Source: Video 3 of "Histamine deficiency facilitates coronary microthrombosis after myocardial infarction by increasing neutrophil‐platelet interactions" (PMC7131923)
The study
The authors use mice lacking histidine decarboxylase (HDC), the enzyme that makes histamine, to ask how histamine affects platelets, neutrophils and blood vessels after heart injury.

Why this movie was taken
To watch transfused platelets and host cells in a living vessel after injury. Washed donor platelets, labelled with DiD (red), were injected into the tail vein of an anaesthetised HDC-EGFP mouse, in which most neutrophils and some monocytes are green. If this is Video 3, the donor was HDC-/-; in Video 2 it was wild type. One exposed mesenteric arteriole (120-200 µm wide in the study) is filmed by fluorescence microscopy: 1 min baseline, 1 min under filter paper soaked in 10% FeCl3, which injures the vessel wall, then 25 min of follow-up. Frames are about 5.2 s apart; clock at top right, 250 µm scale bar at bottom right.

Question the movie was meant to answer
Where and when, if at all, do red platelets and green cells appear in the vessel, and how do they behave over time?

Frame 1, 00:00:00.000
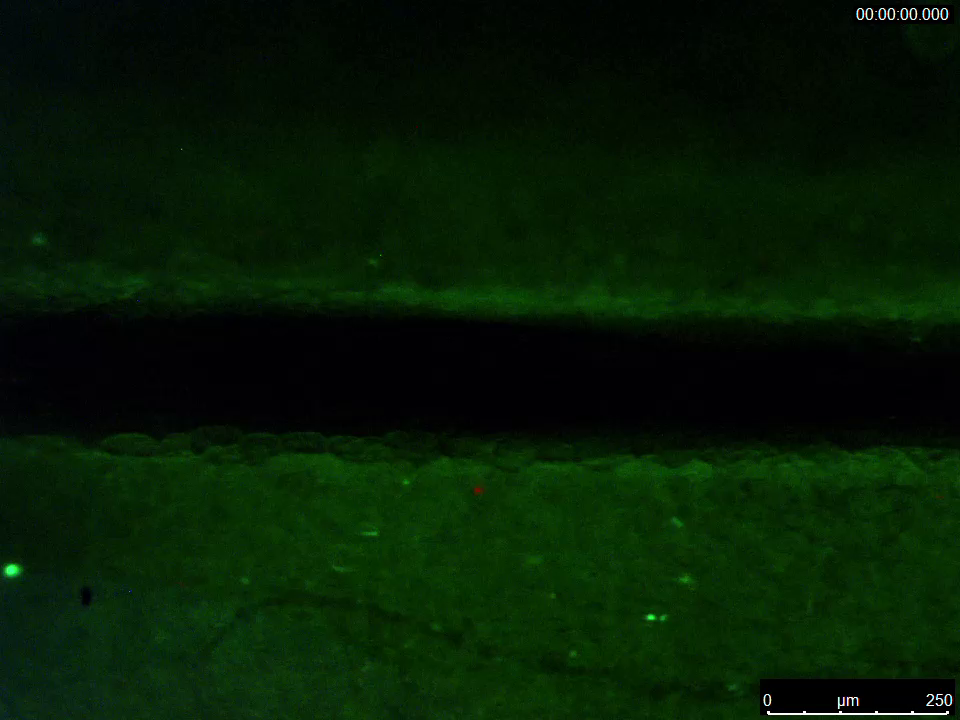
The system is a mesenteric arteriole, which carries blood under high shear past an endothelium that normally keeps platelets and leukocytes from sticking, in part by releasing nitric oxide and prostacyclin. FeCl3 will injure that wall. In other FeCl3 studies, oxidative and red-cell-dependent damage makes platelets adhere and aggregate, and activated platelets can then recruit neutrophils, for instance through P-selectin binding PSGL-1. Here DiD marks only the transfused platelets, so the host's own platelets could build a clot unseen. EGFP reports HDC promoter activity, mainly in neutrophils and some monocytes. If the donor was HDC-/-, its platelets could not make histamine, though the host's cells might still supply it.

At clock zero, presumably baseline, the vessel appears quiet. The dark channel, about 165 µm wide, is probably the arteriole, its blood absorbing light, and it holds no DiD-positive aggregate or adherent EGFP cell. Fast-moving single cells could still be missed. Rounded cells along one margin are probably perivascular fat. Scattered EGFP-positive cells lie in the adjoining tissue, or perhaps in a neighbouring vessel; a few are streak-like, from either elongation or motion. One DiD spot lies outside the channel, too isolated to indicate thrombosis.

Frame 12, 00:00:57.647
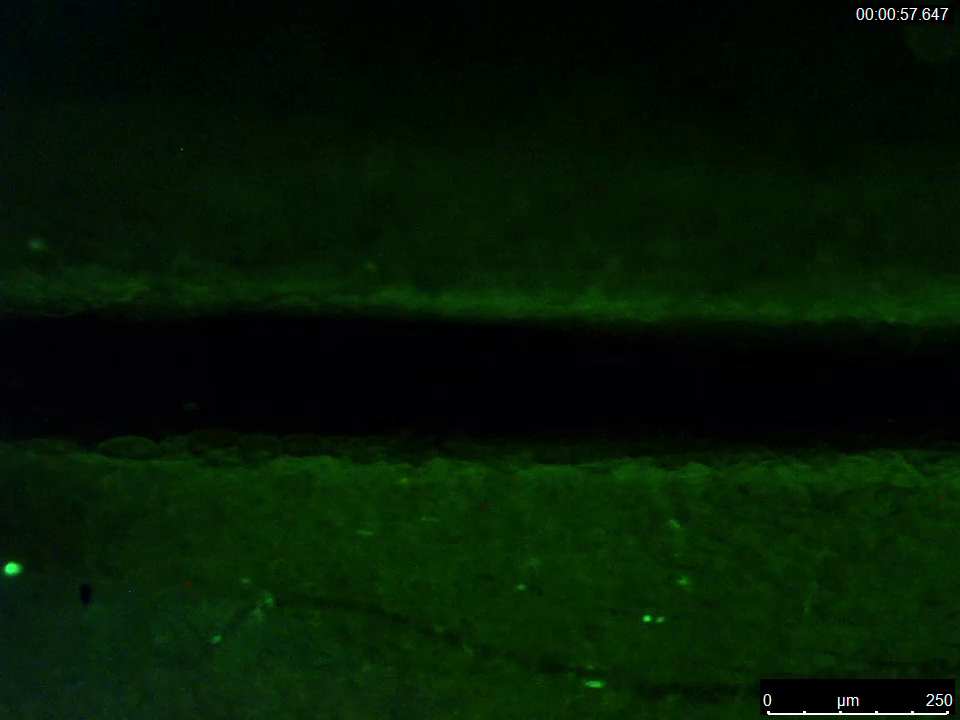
The arteriole stays non-adhesive through what should be the baseline minute: its width is essentially unchanged, and no DiD-labelled platelets or EGFP-positive cells accumulate along its wall. One EGFP-positive cell shows at its fat-lined margin at 10 s and is gone by 16 s, and another shows at the opposite margin only at 52 s. Both suggest brief contact or passage rather than firm adhesion, though either may have been outside the lumen.

EGFP-positive cells also come and go along the thin, curved dark line in the adjoining tissue, so this is probably a small vessel carrying leukocytes; at 57 s cells lie at both ends of its visible course. Other EGFP-positive cells, including the bright pair, hold their places and are probably tissue-resident or already arrested. At least one streak-like cell also stays put, so its shape reflects elongation rather than motion.

The DiD spot creeps roughly 20-25 µm and fades, far too slow for arteriolar flow. It may be a loose platelet clump or dye particle leaving focus.

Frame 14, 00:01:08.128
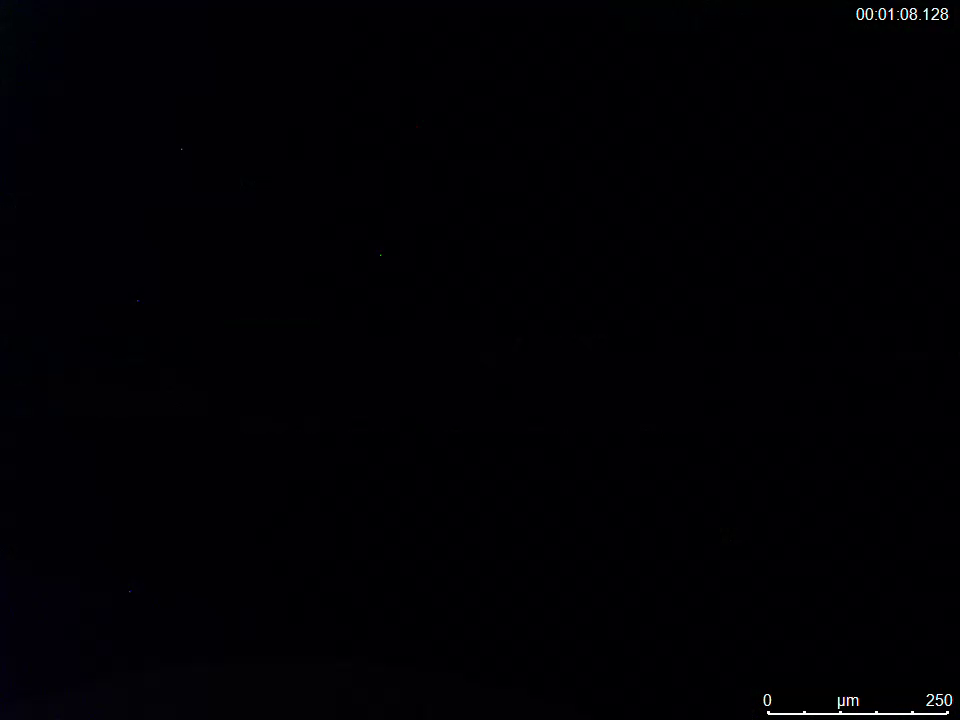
The vessel wall's injury probably begins here, out of sight. Every fluorescent signal, tissue background included, is lost between 62 and 68 s, too abruptly and completely for cells to leave or stop expressing EGFP. The timing fits FeCl3-soaked paper covering the arteriole, though interrupted illumination would look the same. If the paper is on, ferric ions are now entering from the outer wall; other studies link this to endothelial damage, red-cell adhesion and then platelet adhesion, none of which can be judged here.

The last clear view, at 62 s, shows the arteriole still about as wide and free of DiD-positive aggregates. A faint EGFP-positive spot within the channel at 57 s, near the fat-lined margin, is gone by then, so it was probably a leukocyte passing or briefly touching the wall. EGFP-positive cells also changed places along the thin neighbouring vessel, supporting continued leukocyte traffic there, while the bright pair stayed put.

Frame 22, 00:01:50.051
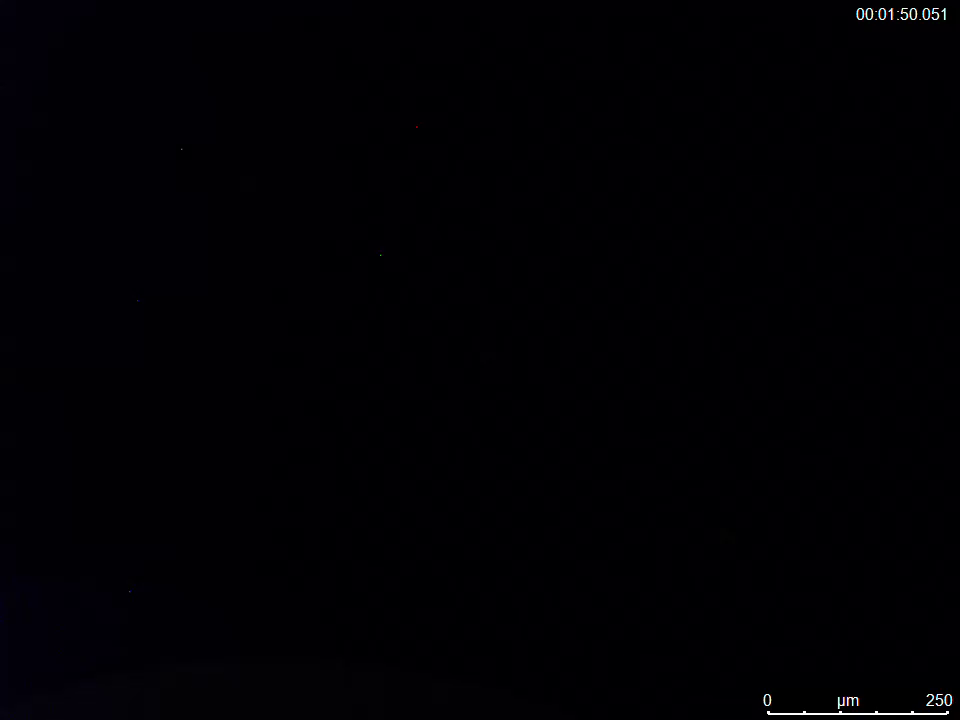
The arteriole is probably still under its one-minute FeCl3 exposure, so its response stays hidden. No tissue, vessel margin, EGFP-positive cell or DiD-labelled platelet can be recognised at any point in these 42 s. The few specks that survive brightening hold exactly the same positions in the dark, as detector pixels would, so they should not be read as arrested platelets or neutrophils. The sustained loss of signal fits the planned treatment better than a brief lapse in illumination, but does not prove the paper is in place.

If it is, iron is probably moving inward through the smooth muscle toward the endothelium. In other FeCl3 studies, iron-laden red cells and plasma proteins collect on the injured wall, and platelets then attach to them. Whether that has begun here is unknown: the darkness is no evidence for or against adhesion. The first clear view afterwards may therefore show a response already under way.

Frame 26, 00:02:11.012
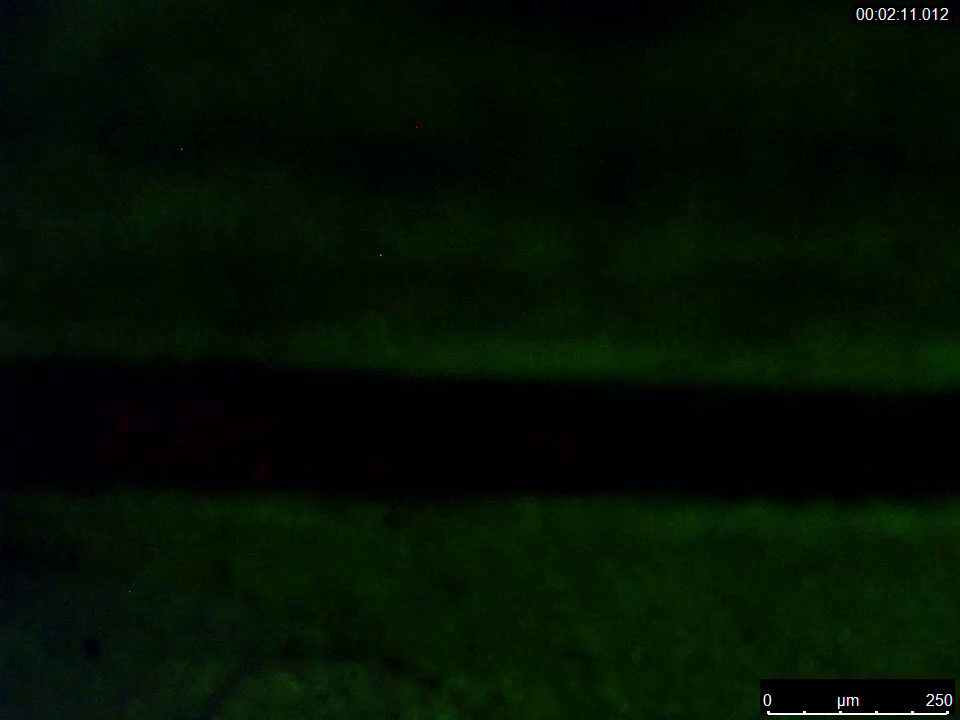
Transfused platelets have probably begun attaching to the injured arteriole. When the vessel comes back into view at 2:06, several faint DiD-positive patches lie within its outline, scattered over roughly 200-240 µm of its length near one end of the visible segment, and one or two weaker spots lie about 350 µm farther along; none was seen there at 62 s. The first group holds its place through 2:11, so these are not platelets carried past at arteriolar speed. Adhesion to the wall nearest the viewer would spread patches across the channel like this, although stagnant blood could also hold them still.

The deposits are small and patchy, consistent with early adhesion rather than a DiD-rich occlusive thrombus, though unlabelled host platelets may add to them. The vessel remains about 150-180 µm wide, with no clear constriction; slight widening is possible.

EGFP-positive cells, including the bright pair, cannot be made out. The view is still dim and regaining brightness, so neither neutrophil loss nor absence from the deposits can be inferred.

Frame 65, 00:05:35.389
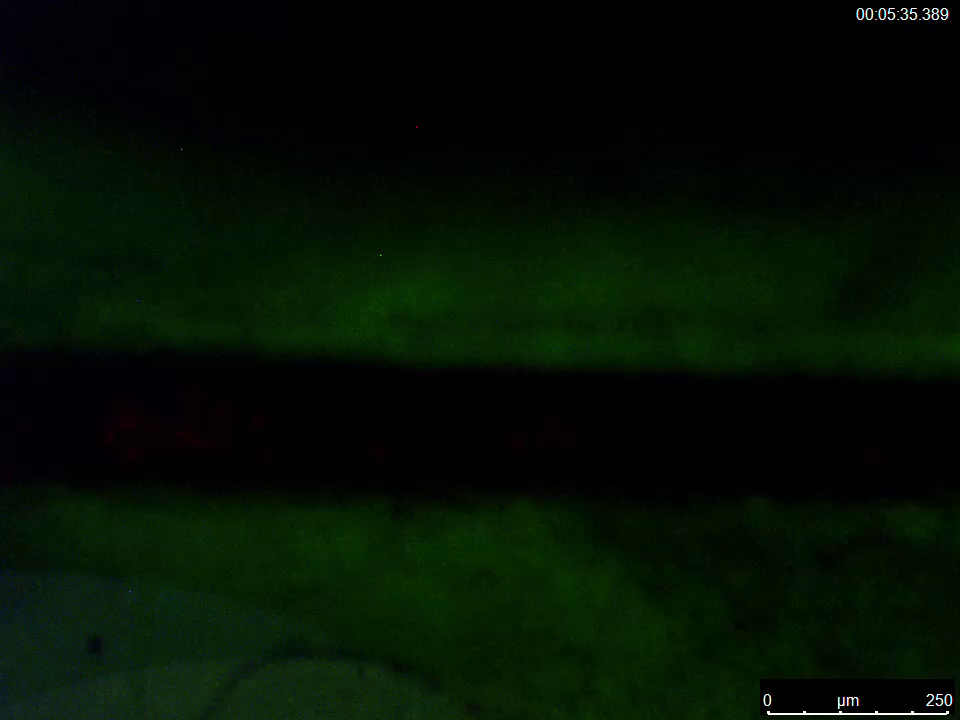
The injured arteriole is holding its transfused platelets and probably adding more, slowly. The DiD-positive patches near one end persist for over three minutes and now form a denser cluster within much the same 200 µm stretch, which argues for anchored platelets, though stagnant blood is not excluded. The weaker spots roughly 350 µm farther along behave differently: they show until about 2:32, are lost by 3:03, and patches are back there by 5:04. Early attachment at that second site was therefore probably reversible. Platelets sticking to one another through activated αIIbβ3 and fibrinogen would explain the consolidation at the first site, but no rapid growth or large embolus is visible. DiD shows only the donor share, so neither total clot size nor occlusion can be judged.

The channel is perhaps 10-15 µm wider, mainly because its far margin shifted; dilation and tissue movement are both possible.

No discrete EGFP-positive cell can be made out. The view stays dim and parts of the tissue darken further. Residual acidic iron could absorb light, quench EGFP or damage cells, and defocus could add to this, so neutrophil absence cannot be concluded.

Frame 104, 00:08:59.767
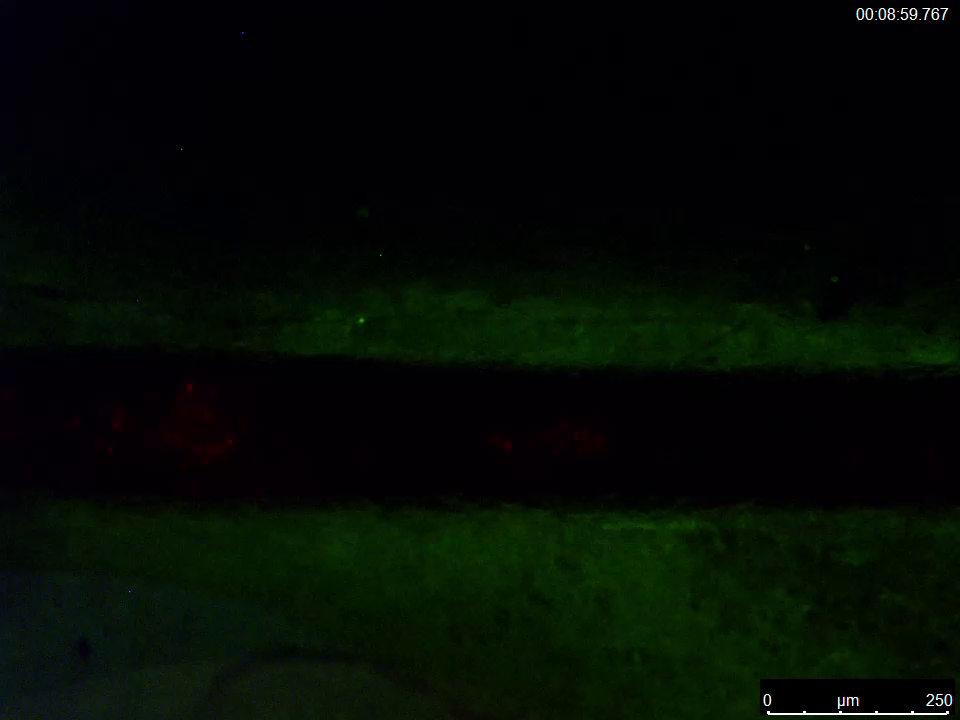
The arteriole now builds and partly loses platelet aggregates in turn, rather than growing one steady plug. At the second site, the faint DiD-positive patches thicken by 7:20 into a mass roughly 100 µm across, beginning before focus improved, so platelets really accumulated. From about 8:18 the mass is drawn out along the vessel, away from the first site: its leading part moves roughly 50-80 µm by 8:44, separates, and is almost gone at 8:49. Flow has probably torn off a small embolus, its αIIbβ3 bonds yielding, while a thin remnant stays anchored. The first cluster, weak at 7:51, has meanwhile become dense again by 8:59. Opposite trends at the two sites argue against a simple brightness change, and the stretching and loss make fully stagnant blood unlikely.

The channel is perhaps 10-15 µm wider, with no constriction, though refocusing blurs that comparison.

With sharper focus, a bright EGFP-positive cell and a few fainter ones appear outside the arteriole, so defocus explains much of their earlier invisibility. The bright cell stays put through 8:59. None is discernible among the platelets, but blood absorption could hide weak ones.

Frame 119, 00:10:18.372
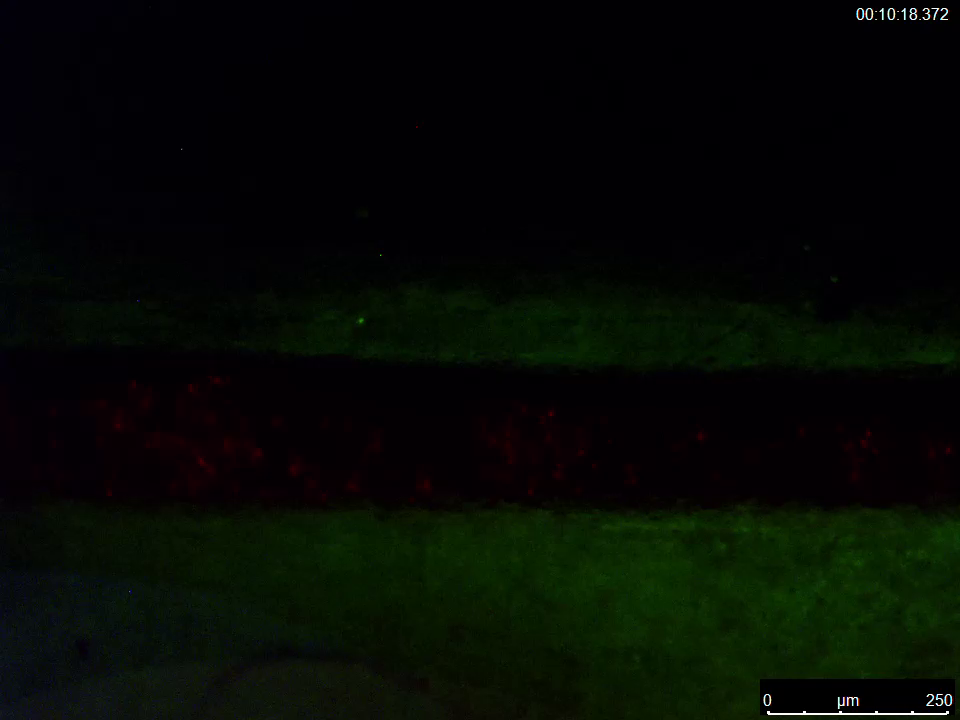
The injured arteriole now captures platelets along most of its visible length, instead of mainly at two sites. DiD-positive deposits at a third site, about 400 µm beyond the second, are clear by 9:36; they hold their position and strengthen through 10:18, as expected of adhesion rather than passage. The second site thins until about 9:25, then rebuilds and widens, while the first spreads as many small patches into the gap between them. Gains at all three sites now replace the opposite trends noted earlier. A slight focus change may add to this, but the bright EGFP-positive cell stays similarly sharp.

Broad wall damage probably seeds many separate aggregates, with ADP and thromboxane from activated platelets recruiting more. The patchiness and gradual strengthening fit this better than one large embolus lodging. Unlabelled host platelets may fill the gaps.

The vessel shows no clear constriction, and no EGFP-positive cell is discernible among the deposits.

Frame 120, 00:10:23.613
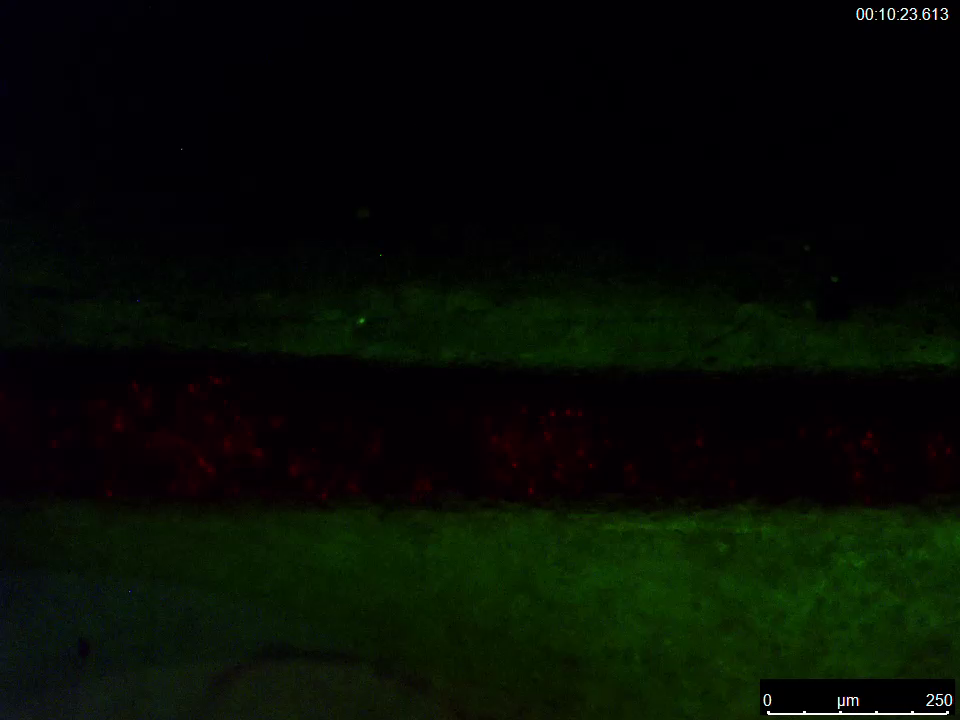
The injured arteriole keeps most of its transfused platelets anchored over these 5 s, while the second site probably gains or rearranges a few. The DiD-positive patches at the first and third sites hold their pattern, as expected of aggregates bound to the wall. Tissue fluorescence rises by about a fifth at the same moment, so the general brightening of the deposits is not new adhesion. At the second site, however, at least two spots appear beside the lone one on the side away from the fat-like cells, making a row along the vessel axis with spots about 15-20 µm apart; the original spot itself does not brighten. Platelets may have attached downstream of one another or been drawn out by shear. One loose clump caught several times as it slid would look similar, so one frame does not establish new adhesion.

The vessel keeps its width, and the bright EGFP-positive cell outside stays put. No EGFP-positive cell is discernible among the platelets, so neutrophil recruitment to the deposits remains unshown.

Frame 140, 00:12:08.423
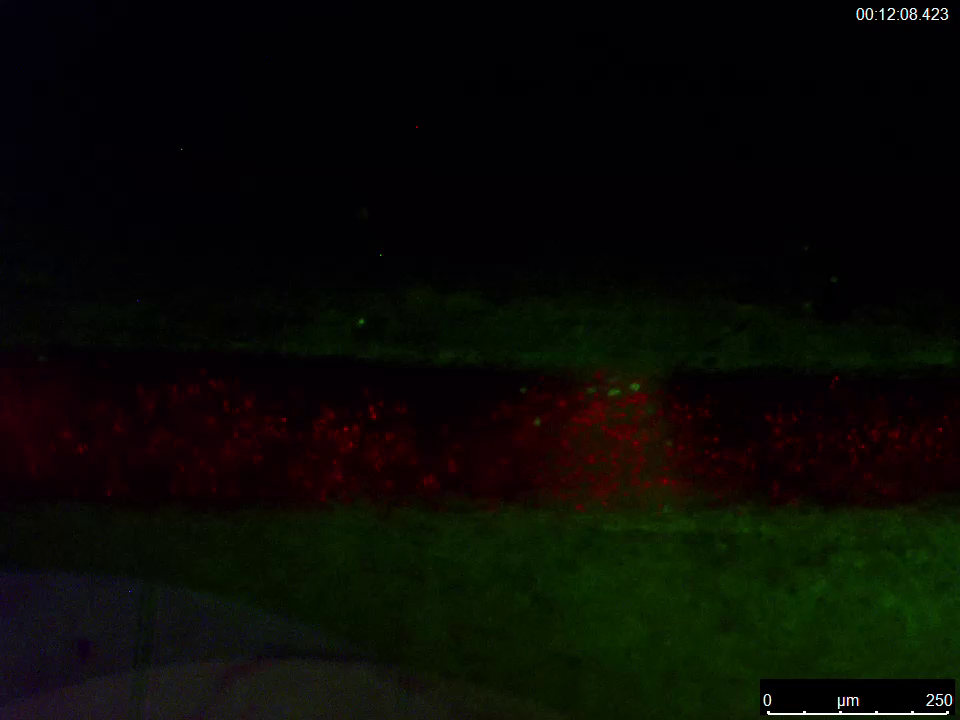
The injured arteriole now gathers leukocytes onto a platelet mass. The first clear EGFP-positive cells inside the channel, probably neutrophils, appear from 11:11: one faint cell beside the second-site mass, then by 11:16 a brighter one at the mass's edge, near the vessel margin opposite the fat-like cells. They arrive minutes after DiD-positive platelets settled there. This order fits activated platelets capturing neutrophils through P-selectin and PSGL-1, but does not prove it.

From 11:31 to 12:08, three cells along that edge advance about 40 µm toward the third site, roughly 1 µm/s, with nearly constant spacing, and the densest platelets shift by a similar 30-45 µm. They are probably riding a sliding or deforming thrombus, though slow rolling is possible. Another EGFP-positive cell stays put from 11:47 to 12:08.

The second mass now spans nearly the whole channel, where a diffuse green-channel glow replaces the dark blood. Platelets may have displaced light-absorbing red cells, exposing tissue fluorescence; out-of-focus EGFP-positive cells could also contribute. Occlusion is possible but unproven. Platelets also build up at the third site and between the first and second.

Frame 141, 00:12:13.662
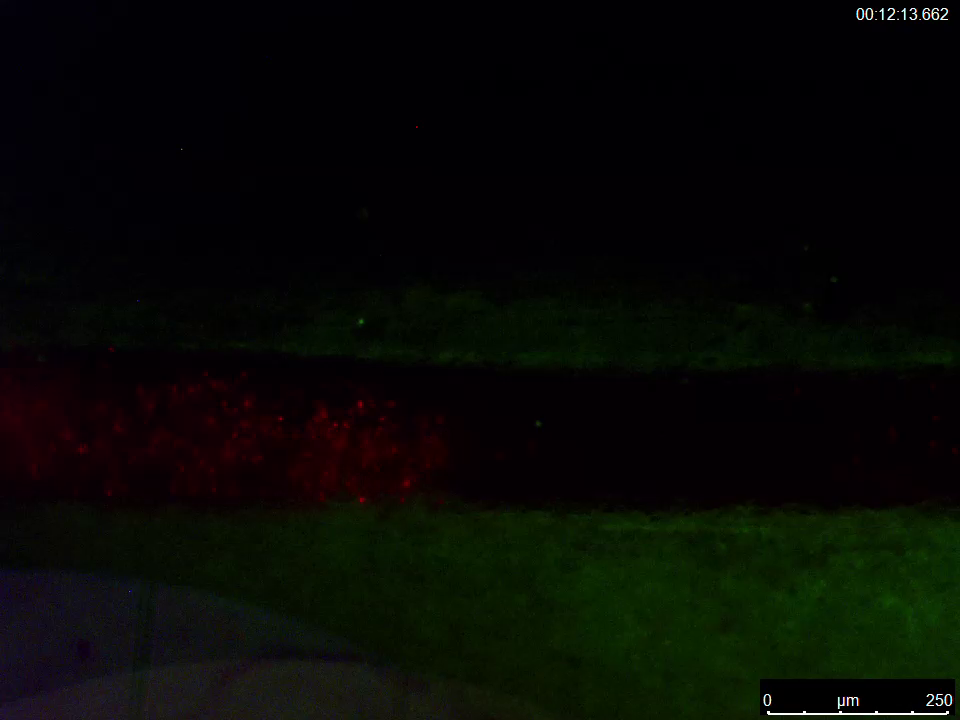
The arteriole has probably just embolised. Within about 5 s, the DiD-positive mass at the second site vanishes with its three clustered EGFP-positive cells, and the third site loses nearly all its platelets. The first site remains densely covered. Bright EGFP-positive cells outside stay visible, so defocus or dimming cannot explain the loss.

The mass had been sliding toward the third site, so flow probably tore it loose and swept or scraped the third site's deposits away with it. Leaving the view within this interval requires roughly 100 µm/s or more, although its exit fell between frames. The joint loss supports the earlier reading that the three cells were riding the thrombus. The diffuse glow disappears too and the channel is dark again, as expected if blood refilled it; any occlusion here was not lasting.

One EGFP-positive cell, apparently the stationary one noted earlier, keeps its place. It is probably anchored firmly to the wall, perhaps through β2 integrins, or to an unlabelled remnant of clot.

